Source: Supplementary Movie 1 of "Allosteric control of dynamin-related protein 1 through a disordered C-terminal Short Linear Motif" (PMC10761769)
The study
Drp1 is a GTPase involved in dividing mitochondria and peroxisomes. The authors change the last few residues of its C-terminus, by deleting or extending them, and compare the variants with wild-type (WT) Drp1 in structure, assembly, GTP hydrolysis and action on membranes.

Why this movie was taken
It is the WT case in a cell-free assay; other movies show the variants. A lipid nanotube (PC, PE, cardiolipin and 0.5 mol% of the fluorescent lipid RhPE) hangs freely between micropillars in a microfluidic chamber. Purified WT Drp1 (0.5 µM) with 1 mM GTP is added. Only RhPE, the membrane, is seen (grey, background subtracted); the protein is not shown. In this assay, fluorescence per unit length is used to measure tube radius: less membrane per length means a thinner tube. Single panel, fluorescence microscopy, printed clock 0.0 to 389.6 s, scale bar 4 µm. The moment the protein arrives is not stated.

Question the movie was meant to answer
Does WT Drp1 with GTP change the shape or continuity of the nanotube, and if so where and when?

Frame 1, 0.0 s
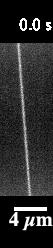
The nanotube is a stripped-down stand-in for the narrow neck of a dividing mitochondrion: a lipid bilayer rolled into a cylinder and held under tension between micropillars. Cardiolipin, a mitochondrial lipid, gives it the negative charge that Drp1 binds. In cells, Drp1 is recruited to mitochondria by adaptor proteins, assembles into helices around them, and uses GTP hydrolysis to constrict the membrane and then disassemble. Here there are no adaptors, no ER and no actin, so any remodelling must come from Drp1, GTP and the membrane's own mechanics. Tension favours a thinner tube and bending stiffness resists it; a Drp1 scaffold squeezing one stretch should push lipid into the neighbouring membrane, leaving a local drop in RhPE signal. If the squeeze is tight enough, the tube could be severed.

At present the tube appears to be at its resting balance. About 18 µm of it runs taut and unbroken, with RhPE nearly even along its length, so there is no sign of a sustained constriction. A few slightly brighter grains are within what noise would produce. The true radius is probably below optical resolution, so brightness, not apparent width, reports it. Drp1 is unseen, so a bare tube and one with sparse, non-constricting protein would look alike.

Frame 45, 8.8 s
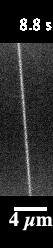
The nanotube did not visibly remodel over these 8.8 s: it remains one taut, unbroken cylinder along the same line, with RhPE near its starting level along the whole length. The brighter and dimmer grains change place from moment to moment, as noise would, whereas a Drp1 scaffold gripping one stretch should leave a dim segment that stays put or grows. So no constriction large or lasting enough to detect has formed.

That is compatible with Drp1 not yet having reached the tube, or with a lag while it binds cardiolipin and builds up to a helix long enough to squeeze; in other work, dynamin-family scaffolds on tubes typically need to nucleate before they grow. The membrane signal alone cannot separate these. The steadiness is still useful: bare tension does not thin or break this tube on the scale of seconds, and RhPE shows no obvious bleaching, which gives a baseline for judging later local losses.

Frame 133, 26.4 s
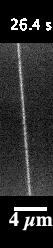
The nanotube stays one continuous, taut cylinder from 8.8 to 26.4 s, and until about 20 s it shows no remodelling: RhPE remains at its starting level along the whole length, and the small bright grains keep changing place as noise would. In the last few seconds, however, a narrow stretch just past mid-length loses about 10–20% of its RhPE and keeps its place, while the membrane around it holds the starting level. RhPE over the whole tube falls by no more than 1–3%.

The first 20 s serve as a baseline: this tube is mechanically stable, and bleaching is negligible. A loss confined to one short site is what a local narrowing would give, whereas bleaching or rising tension should dim the whole tube. It is probably the first short Drp1 patch gripping the membrane, but one shallow dip followed for a few seconds is only a candidate, and with the protein unseen its arrival cannot be dated.

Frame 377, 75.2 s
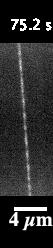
The nanotube is being squeezed at many places at once, though it remains continuous and taut. From about 28 s, narrow dips in RhPE appear along the whole tube, and by 40–44 s about nine are present, roughly 1–3 µm apart, with RhPE down to about 0.7 of its starting level at each. The membrane between them still holds its full starting signal, so this is local narrowing and not bleaching or a general rise in tension, either of which should dim the tube evenly.

At about 49 s the row of dips slides up to 1 µm along the tube within a second and then settles 0.2–0.8 µm from where it was, as if the membrane had been tugged lengthwise; the cause is unknown. Afterwards the sites deepen and lengthen: by 75.2 s the deepest holds about 0.45 of its starting RhPE and over 40% of the tube is clearly dimmed. The stretches between them barely exceed their starting level, while total RhPE has fallen by about a fifth, so most of the displaced lipid has probably left for the reservoirs.

The likely cause is Drp1 nucleating on cardiolipin at scattered sites and growing short scaffolds. The protein is unseen, so this and the role of GTP hydrolysis are inferences. RhPE still bridges every dip, so there is no scission.

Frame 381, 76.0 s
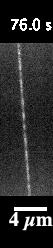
The nanotube stays continuous and taut over this 0.8 s, with no scission and no new constriction. The whole visible stretch shifts sideways together by about 0.1 µm while staying straight. A severed tube would instead retract or go slack, so this is more likely a small sway in flow or drift of the chamber, and not evidence of Drp1 acting.

The row of narrowed sites and wider stretches is the same at both moments and does not slide along the tube as it sways. That is what real differences in tube radius would do, as short, tight scaffolds separated by wider membrane would give, and not what wandering noise would. The dips are no deeper than before. If Drp1 has assembled here, it has not visibly advanced the squeeze in under a second; RhPE still bridges the narrowed stretches.

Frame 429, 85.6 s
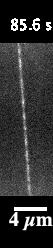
The nanotube now carries about a dozen narrowed sites that hold their places from 76.0 to 85.6 s, which is firm evidence of local constriction. The deepest lie around and just past mid-length, two of them about 2 µm apart with a wider, brighter segment between, and they keep roughly 0.4–0.5 of their starting RhPE. The one on the near side of that segment dips to about 0.36 near 84 s and partly fills in by 85.6 s; a swing of that size is within flicker, so it is not firm evidence of relaxation.

Drp1 scaffolds anchored on cardiolipin would probably act this way, pinning the radius locally while the membrane between them stays near its starting width. Freely moving lipid fluctuations should not stay put for 10 s. The squeeze is still creeping forward slightly, because the narrowed stretches together cover a little more of the tube than some ten seconds ago and total RhPE is down by about 23%. The tube is still straight and taut, without the recoil expected of severed ends, so these sites are thin, continuous necks. The role of GTP hydrolysis is unresolved.

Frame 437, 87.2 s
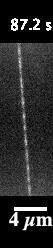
The nanotube stays continuous, taut and on nearly the same line from 85.6 to 87.2 s, so no scission has occurred. The row of necks keeps its places through these 1.6 s. The one just past mid-length looks fainter at 87.2 s, but RhPE still crosses it and the dimming is no larger than the earlier flicker. If a Drp1 scaffold is gripping there, it is probably holding a short, narrow neck without breaking it.

The brighter segments between the necks also recur in place. A thin, slanted tube sampled by camera pixels can brighten and dim at intervals, but the tube had the same slant at the start, when its RhPE was even. The unevenness is therefore a change in the membrane itself: less lipid per length at the necks than the tube began with.

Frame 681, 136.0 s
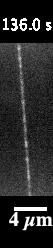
The nanotube survives another 49 s as one taut, continuous cylinder, and its constriction slows towards a plateau. The necks stay at about half their starting RhPE on average, but they lengthen somewhat, several reaching more than 1 µm, so that narrowed membrane now takes up over half the visible tube. Total RhPE, which had been falling since about 25 s, levels off near 0.75 of the start from about 95 s. Because it levels off while imaging continues, bleaching is not the cause; a quarter of the membrane has probably been pushed out to the reservoirs.

The sites also move. Towards one end, a bulge creeps about 0.6 µm outward between about 100 and 136 s, and the neck beyond it travels with it and deepens. Between mid-length and the bright spot just past it, a smaller bulge loses about a fifth of its RhPE, so the necks on either side of it are beginning to merge. Lengthening Drp1 scaffolds could both push bulges along and empty a small one trapped between them. That is a guess, since the protein is unseen; GTP turnover may also limit how far the scaffolds grow.

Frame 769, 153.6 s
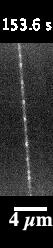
The nanotube, still taut and unbroken, suddenly becomes more strongly beaded. Until about 149.6 s the bulges hold about their starting RhPE and the necks about half. At 150.4 s the bulges all along the tube brighten together by roughly 20% within about a second and look more compact, while the necks stay as they were. The clearest are the spots at mid-length, just past it and near one end; the latter two now hold about 1.5 times their starting RhPE. The tube's apparent breadth does not change, so a sharper focus is unlikely.

The necks were already in place, so this is not the start of squeezing. A sudden fall in tension could explain it: membrane free to respond would swell, whereas necks clamped by Drp1 scaffolds would keep their radius. Total RhPE rises by only 2–3%, so much of the gain may be lipid gathered from the bulges' own shoulders. Both are guesses.

The small bulge between the mid-length spot and the next keeps fading, so the narrowed membrane there becomes one stretch about 2 µm long. RhPE still bridges it, and there is no scission.

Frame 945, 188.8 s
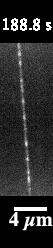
The nanotube keeps its beaded look for another 35 s and the necks tighten a little further, without approaching scission. Averaged over the tube, RhPE in the necks falls from about 0.51 to 0.46 of its starting level, and the share of the tube holding less than 0.6 rises from under a third to about two fifths. Most of this had happened by about 184 s. The bulges keep their RhPE: the spot just past mid-length stays near 1.5 times its start, and the one near the end near 1.6, within about 0.3 µm of their sites. The tube remains taut and unbroken.

Steady bulges beside slowly deepening necks fit continued gripping of the narrowed stretches better than bleaching, which should dim both. The small bulge between mid-length and the next spot remains well below its former level, inside a neck now about 2 µm long.

If Drp1 is responsible, its scaffolds are probably still tightening or filling gaps, with subunits perhaps exchanging as GTP is hydrolysed. With the protein unseen, that is a guess.

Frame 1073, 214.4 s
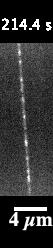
The nanotube holds its beaded state for another 26 s, and the squeeze is levelling off. RhPE in the necks changes only from about 0.45 to 0.43 of its starting level, and the total stays near three quarters. The RhPE-rich spots just past mid-length and near one end stay within about 0.3 µm of their sites throughout. The smaller spot between them fades somewhat around 204–208 s, and others flicker, but every neck keeps its bridging RhPE, and the taut tube shows no scission.

Such persistence needs something to maintain it. In fluid bilayers, lipids typically diffuse about a micrometre in a second or less, and tension tends to smooth bulges. Short Drp1 scaffolds could resist this by clamping the necks while GTP turnover limits their growth. They may also hinder lipid from passing beneath them: on other tubes, a BAR-protein scaffold nearly stopped lipid exchange that took under 5 s on bare membrane [PMC5576516]. Whether Drp1 does so here is untested.

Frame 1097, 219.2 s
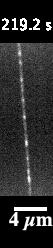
The nanotube holds its beaded state for another 5 s, with no sign of tighter squeezing or scission. The RhPE-rich spots just past mid-length and near one end keep their places to within about 0.2 µm. The smaller bulge beside the end spot also stays put, and the dim gap between them fills and clears from one moment to the next, which is flicker and not a neck closing. RhPE still bridges every dim stretch, and the tube stays taut.

If short Drp1 scaffolds are pinning these sites, they neither lengthen nor let go measurably over several seconds, perhaps because GTP-driven subunit loss roughly balances addition. That is a guess, since the protein is unseen; the constriction itself is measured, but its link to Drp1 is not.

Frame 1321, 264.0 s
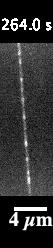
The nanotube holds its beaded state for another 45 s without measurable tightening, and it stays taut and unbroken, so there is still no scission. The RhPE-rich spots just past mid-length and near one end remain at their sites to within about 0.1–0.2 µm. The smaller spot between them, which I described as fading at 214.4 s, reappears at the same site by about 241 s and is compact again at 264.0 s, so that fading was not a lasting loss. The dim membrane on either side of it flickers but neither lengthens steadily nor loses its bridging RhPE.

A bulge returning to the same place suggests something fixed marks its borders, as short Drp1 scaffolds that stay put while GTP turnover exchanges their subunits might. That is a guess. The necks as a group stay near 0.45 of their starting RhPE, so they neither close nor relax.

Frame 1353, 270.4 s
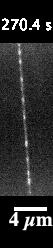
The nanotube holds its beaded state for another 6 s with no sign of tighter squeezing. It stays taut and unbroken, and faint RhPE still bridges every dim stretch. The RhPE-rich spots keep their sites to within about 0.2 µm. The small bulge between the one just past mid-length and the end pair is weaker at 270.4 s, but it has faded and recovered before, so this is flicker and not lipid being driven out for good.

The spots are unevenly spaced, with gaps from about 1 to 3 µm along a nearly straight tube. A tube beading by itself under tension should tend towards a regular spacing, so the irregularity favours scattered, local causes. Short Drp1 scaffolds nucleating at chance sites could produce it, now probably holding their stretches without extending them as GTP is hydrolysed. With the protein unseen, this remains a guess.

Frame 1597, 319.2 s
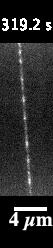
The nanotube holds its beaded state for another 49 s without measurable tightening, staying taut and unbroken, so there is still no scission. The RhPE-rich spots just past mid-length and near one end keep their sites to within about 0.2 µm. The small bulge between them recovers by 278 s and persists, confirming that its weakening at 270.4 s was flicker. The dim neck between that bulge and the end pair varies in brightness but remains bridged.

The necks stay near 0.45 of their starting RhPE and the bulges near 1.3 times theirs, as they have for over a minute. In another reconstitution, Drp1 with GTP on tubes too wide to cut produced repeated narrowing and recovery at single sites [PMC6286342]. No such cycling is seen here: each neck holds. Short Drp1 scaffolds that turn over subunits without coming off together would behave this way, but that is a guess, since the protein is unseen.

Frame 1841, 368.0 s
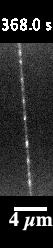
The nanotube holds its beaded state for another 49 s without measurable tightening. It remains taut, with RhPE bridging every dim stretch, so there is no scission. The main RhPE-rich spots stay within about 0.2 µm of their sites. The mid-length spot is diffuse through the middle of the interval and compact again by 368.0 s. The smaller bulge of the end pair gains RhPE overall, from about 1.05 to 1.2–1.3 times its start, although it blurs into its neighbour around 360 s and looks weaker at 368.0 s, a change of a size that has come and gone before.

The necks have now stayed near 0.45 of their starting RhPE for over 150 s, so if short Drp1 scaffolds hold them, they are probably near a steady state, with GTP-driven subunit loss balancing addition and no net squeeze. In another reconstitution, Drp1 with GTP severed membrane tubes, less often as the starting radius grew [PMC6286342]. This tube has been constricted but not cut in six minutes. Starting radius, incomplete coverage and stalled scaffolds are all possible reasons that the membrane signal cannot separate.

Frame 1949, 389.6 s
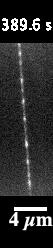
The nanotube ends the movie as it has been since about 200 s: beaded, taut, constricted and uncut. The RhPE-rich spots stay within about 0.2 µm of their sites, and faint RhPE bridges the dim stretches between them. The smaller bulge of the end pair, weak at 368.0 s, is distinct again from about 371 to 386 s, so its weakening was flicker. It is fainter once more at 389.6 s, as is the membrane at that extreme end, but a single moment cannot show that a neck is closing there.

Within the 389.6 s recorded, therefore, adding 0.5 µM Drp1 with GTP is followed by constriction at many sites but no scission. At the end the necks hold about 0.45 of their starting RhPE, the bulges about 1.3 times theirs, and the tube as a whole about three quarters. Short scaffolds that grip without completing a cut could explain this. Cutting may need longer or tighter helices, or partners missing here, but that is a guess. With the protein unseen, arrival time, coverage and GTP's contribution remain unresolved. A protein-free tube and one with Drp1 but no hydrolysable GTP would test them.

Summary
The nanotube mimics the neck of a dividing mitochondrion. Tension thins it and bending stiffness resists; Drp1, binding cardiolipin and assembling, can impose its own radius. RhPE is even for about 20 s. From 20–35 s narrow dips appear at about nine scattered sites, while the membrane between them keeps its starting signal. At about 49 s the row of dips slides abruptly along the tube; the necks then deepen and lengthen to about half their starting RhPE. The tube as a whole loses about a quarter of its RhPE by 95 s and then levels off, so lipid has probably left for the reservoirs.

At 150.4 s the bulges gain about 20% RhPE within a second while the necks stay put. The necks tighten slightly more until about 200 s and then hold near 0.45 of their start, with bulges near 1.3 times theirs, to 389.6 s. The bulge near one end creeps about 0.6 µm outward after 150 s. There is no scission.

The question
Yes for shape, no for continuity. Once WT Drp1 with GTP is supplied, the tube becomes constricted at many sites along its length, from about 25–30 s, nearly complete by 95 s and settled by about 200 s. It stays continuous to 389.6 s. The loss is local, begins from an even tube and stops while imaging continues, so bleaching does not explain it. The tube's slant does not either, because it was the same at the start. In companion movies of two C-terminal variants, and of WT with GIPC-1, similar dips come first and then the whole tube vanishes within about a second, at about 38, 33 and 267 s. Nothing like that happens here. Without protein signal or a protein-free control, assigning the constriction to Drp1, and to GTP hydrolysis, remains an inference.

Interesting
First, constriction stops short of cutting. The necks hold below half their starting RhPE for some three minutes, without closing or relaxing. In another reconstitution, tubes too wide to cut narrowed and recovered repeatedly [PMC6286342]. Scaffold growth might balance GTP-driven loss here, or coverage may be incomplete. The plateau is secure, its mechanism a guess. Test: compare GTP with a non-hydrolysable analogue, and measure Drp1 exchange by photobleaching.

Second, the bulges persist although fluid lipid under tension should smooth them. Scaffolds may clamp the necks and also slow lipid passing beneath them, as a BAR-protein scaffold does on other tubes [PMC5576516]. One small bulge does slowly empty, and its two necks merge, so the trapping is not complete. Test: bleach RhPE in one bulge and see how fast it recovers, with and without Drp1.

Third, at 150.4 s all the bulges swell together while the necks do not. A drop in tension would swell free membrane but not clamped necks. Speculative, since another imaging or flow change is not excluded. Test: alter tension on purpose while imaging labelled Drp1; the stretches that fail to respond should be those carrying it.

